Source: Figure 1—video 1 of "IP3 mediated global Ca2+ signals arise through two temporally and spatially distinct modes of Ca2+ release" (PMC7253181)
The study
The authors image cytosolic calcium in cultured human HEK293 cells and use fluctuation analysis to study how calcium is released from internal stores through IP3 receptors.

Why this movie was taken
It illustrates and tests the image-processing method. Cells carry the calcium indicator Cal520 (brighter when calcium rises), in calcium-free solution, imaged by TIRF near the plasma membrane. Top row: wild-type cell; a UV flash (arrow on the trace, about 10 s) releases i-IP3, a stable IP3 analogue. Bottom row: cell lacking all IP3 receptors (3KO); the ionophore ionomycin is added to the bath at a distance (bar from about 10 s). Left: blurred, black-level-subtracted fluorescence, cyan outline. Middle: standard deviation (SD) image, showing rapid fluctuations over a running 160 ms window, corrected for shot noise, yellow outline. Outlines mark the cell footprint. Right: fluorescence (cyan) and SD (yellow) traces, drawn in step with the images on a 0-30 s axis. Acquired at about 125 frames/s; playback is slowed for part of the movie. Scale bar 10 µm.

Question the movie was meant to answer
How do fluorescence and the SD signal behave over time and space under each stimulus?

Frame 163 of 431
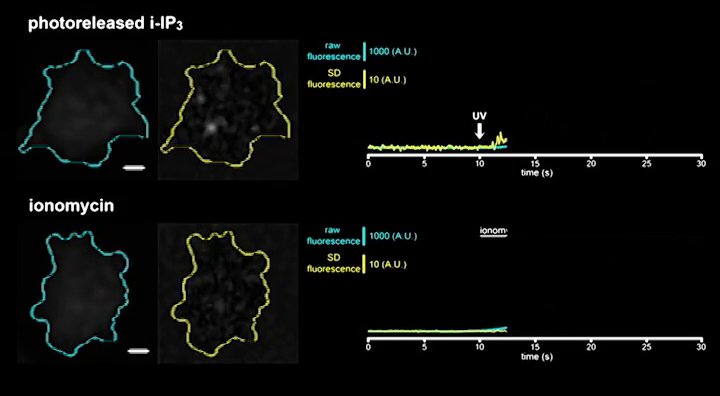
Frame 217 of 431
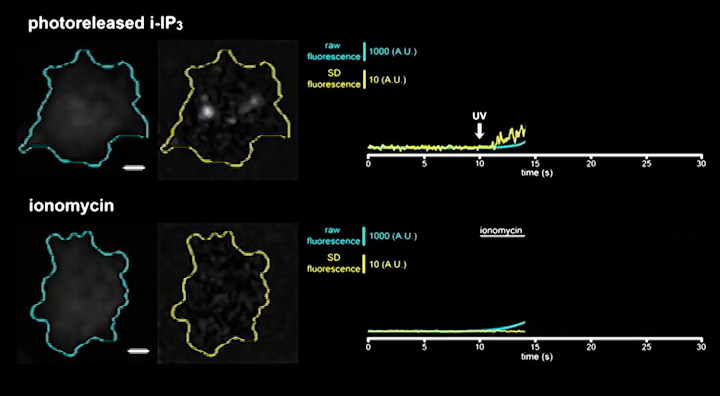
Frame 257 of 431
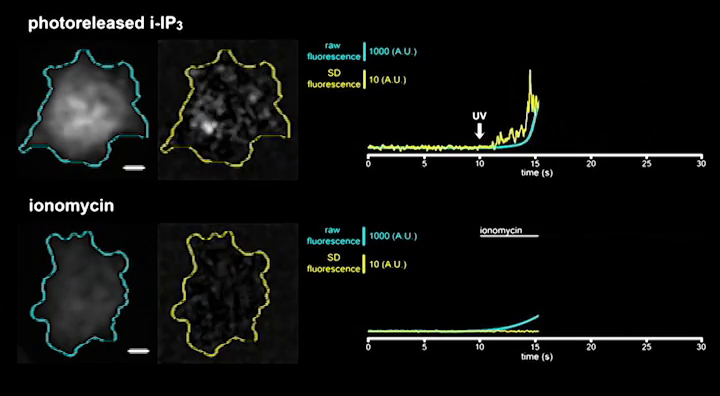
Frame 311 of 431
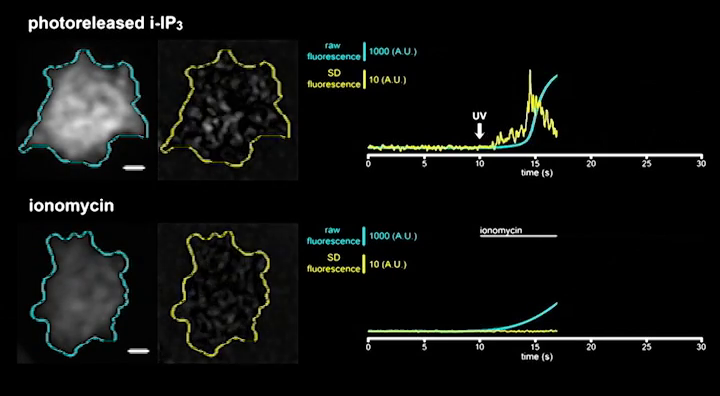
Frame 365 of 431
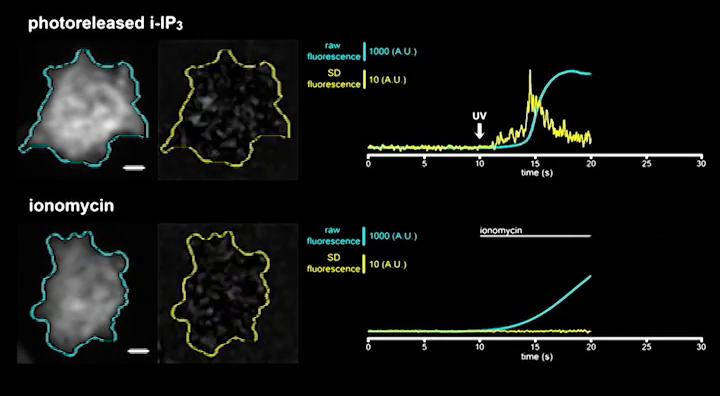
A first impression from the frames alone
Most of the calcium rise arrives after the flicker has peaked and while it is collapsing. Seen: SD peaks near 14.5 s, when Cal520 has made only about a fifth to a quarter of its eventual rise. Fluorescence then climbs steeply to a crest just after 18 s, while SD falls to about a fifth of its peak by 17 s. Inference: puffs may start the global signal without carrying most of it. A second, smoother release mode could take over, such as many dispersed or unclustered receptors opening asynchronously, or release deeper in the cell beyond the TIRF field. Alternatives: a falling ER store shrinks each puff, calcium inhibits the clusters, or Cal520 saturation compresses both signals. Saturation alone fits poorly, because the 3KO cell later reaches higher fluorescence and one strong SD flare still occurs near 17.5 s; dye loading may differ between the cells.

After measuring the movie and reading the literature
Calcium keeps rising after the puffs peak
In five of six human cells given the calcium-releasing signal IP3 or a drug that makes it, brief local calcium bursts peaked before half of the cell-wide rise was complete and faded as it finished, which is the already published main result of the paper this movie comes from.

When IP3 floods a cell, calcium leaves the endoplasmic reticulum in brief local puffs and the whole cell then lights up. The question was whether the puffs are still going while most of the rise happens.

In the wild-type cell of this movie the fluctuation signal peaks at 14.46 s, with Cal520 at about 20% of its rise; the crest comes at 18.23 s. Fluctuations are near 0.3 of their smoothed peak at 17 s and reach a fifth only at the crest. A knockout cell given ionomycin reaches a 16% taller trace with a flat fluctuation trace.

The pattern holds in 5 of 6 stimulated cells with a clear flurry. It fails in the slow responder, where 55% of the rise is already done at the fluctuation peak and fluctuations are still 0.64 of peak at the crest. The claim is therefore limited to medium and fast responses.

One measurement cuts against the wider inference. Fluorescence accumulates release and must lag behind it. After correcting for removal, estimated release in the main cell tracks the fluctuations closely (r = 0.95, lead 0.36 s). When fluctuations had halved, 67-92% of the rise was complete in the five cells where they did halve. Most of the rise falls in the fading half of the flurry, not after it. The movie alone cannot show that puffs carry only a minority of release.

That case rests on the authors' other experiments. Cells with partly depleted stores give large rises with few puffs; in the companion movie the depleted cell shows an SD bump of 4.3 against 53 px, although its trace then dips below zero, hinting at slight over-correction. A low-affinity dye shows the same order, and ionomycin drives Cal520 far higher than IP3 does. Raised calcium and EGTA argue against cytosolic inhibition; light-sheet imaging argues against hidden interior puffs. The authors put puffs at about 41% of the initial rise and 13-17% of the total. What the smooth mode is physically remains untested.

The observation is the paper's headline: stated in its abstract, plotted for this cell in Figure 1, averaged over eight cells in Figure 1 supplement 3, and robust to filter settings. Puffs can still be seen at the crest, so they become rare rather than stop. Only an ER calcium sensor, among the reader's proposed tests, was not done. A later paper cites the result as a challenge to the building-block view; searches found no separate report. Nothing new remains.

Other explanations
1. Integration alone: fluorescence sums puff release and must crest after SD. For: r = 0.95; 67-92% of the rise is done by SD half-fall in all 5 cells where SD halves. Against: a 56 px rise with an SD bump of 8% of the replete cell's, and Fig 5. Explains much of the timing; 10% as sufficient.
2. Small or asynchronous punctate events missed by the 3-20 Hz filter. For: WT late SD about 0.2 of peak vs flat 3KO; puffs resolved at the global crest (Fig 3 supp 1); spatial SD falls lower than temporal SD late (Fig 1 supp 3), so part of the late temporal signal may not be local. Merges with diffuse release. About 25% as a contributor.
3. Cal520 saturation. Against: ionomycin reaches about 18 F/F0 vs about 8 for i-IP3 (3 cells each), fluo-8L, 3KO trace 16% taller though dye loading may differ, late flare. Under 5%.
4. Deeper release spreading into TIRF. Against: light-sheet. About 5%.
5. Cytosolic calcium inhibition. Against: Fig 4. About 5% as main cause.
6. Shot-noise over-correction pulling SD down. Against: 3KO SD not negative at equal brightness; fluorescein calibration linear. For: ER-depleted SD dips to -6.7 px at its crest, so modest over-correction occurs in that cell and could hide weak puffs there. Under 5% as the main cause.

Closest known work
PMC7253181, the source paper (opened): same observation, same cell, same interpretation, with controls. Nothing is left as new beyond a restated caveat on timing.
PMC8302619 (opened at passages): cites it as the challenge to the building-block view; it concerns KRAP licensing and does not compare flicker with rise.
PMC6127726, PMC9971896 (abstracts only): puffs as building blocks; termination of single puffs, not of flurries. PMC8578705 (abstract only): quantal release, no fluctuation analysis.

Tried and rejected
Automatic footprint masks failed on broken outlines; interior boxes used instead. First 3KO trace window cut off the curve's top; re-measured. First noise estimates in other movies were inflated by coloured label text and the fast cell's F fraction (0.05) and ER-replete crest (9.0 s) were wrong; replaced by checks (0.19; 11.8 s). Noise for the fast and carbachol cells is still uncertain (4.2 and 2.3 px, from the same text), but their SD peaks are near 50 px. An earlier statement that the pattern held in 5 of 5 further cells is withdrawn: the slow cell fails. Also withdrawn: that the ER-depleted SD bump was not significant.

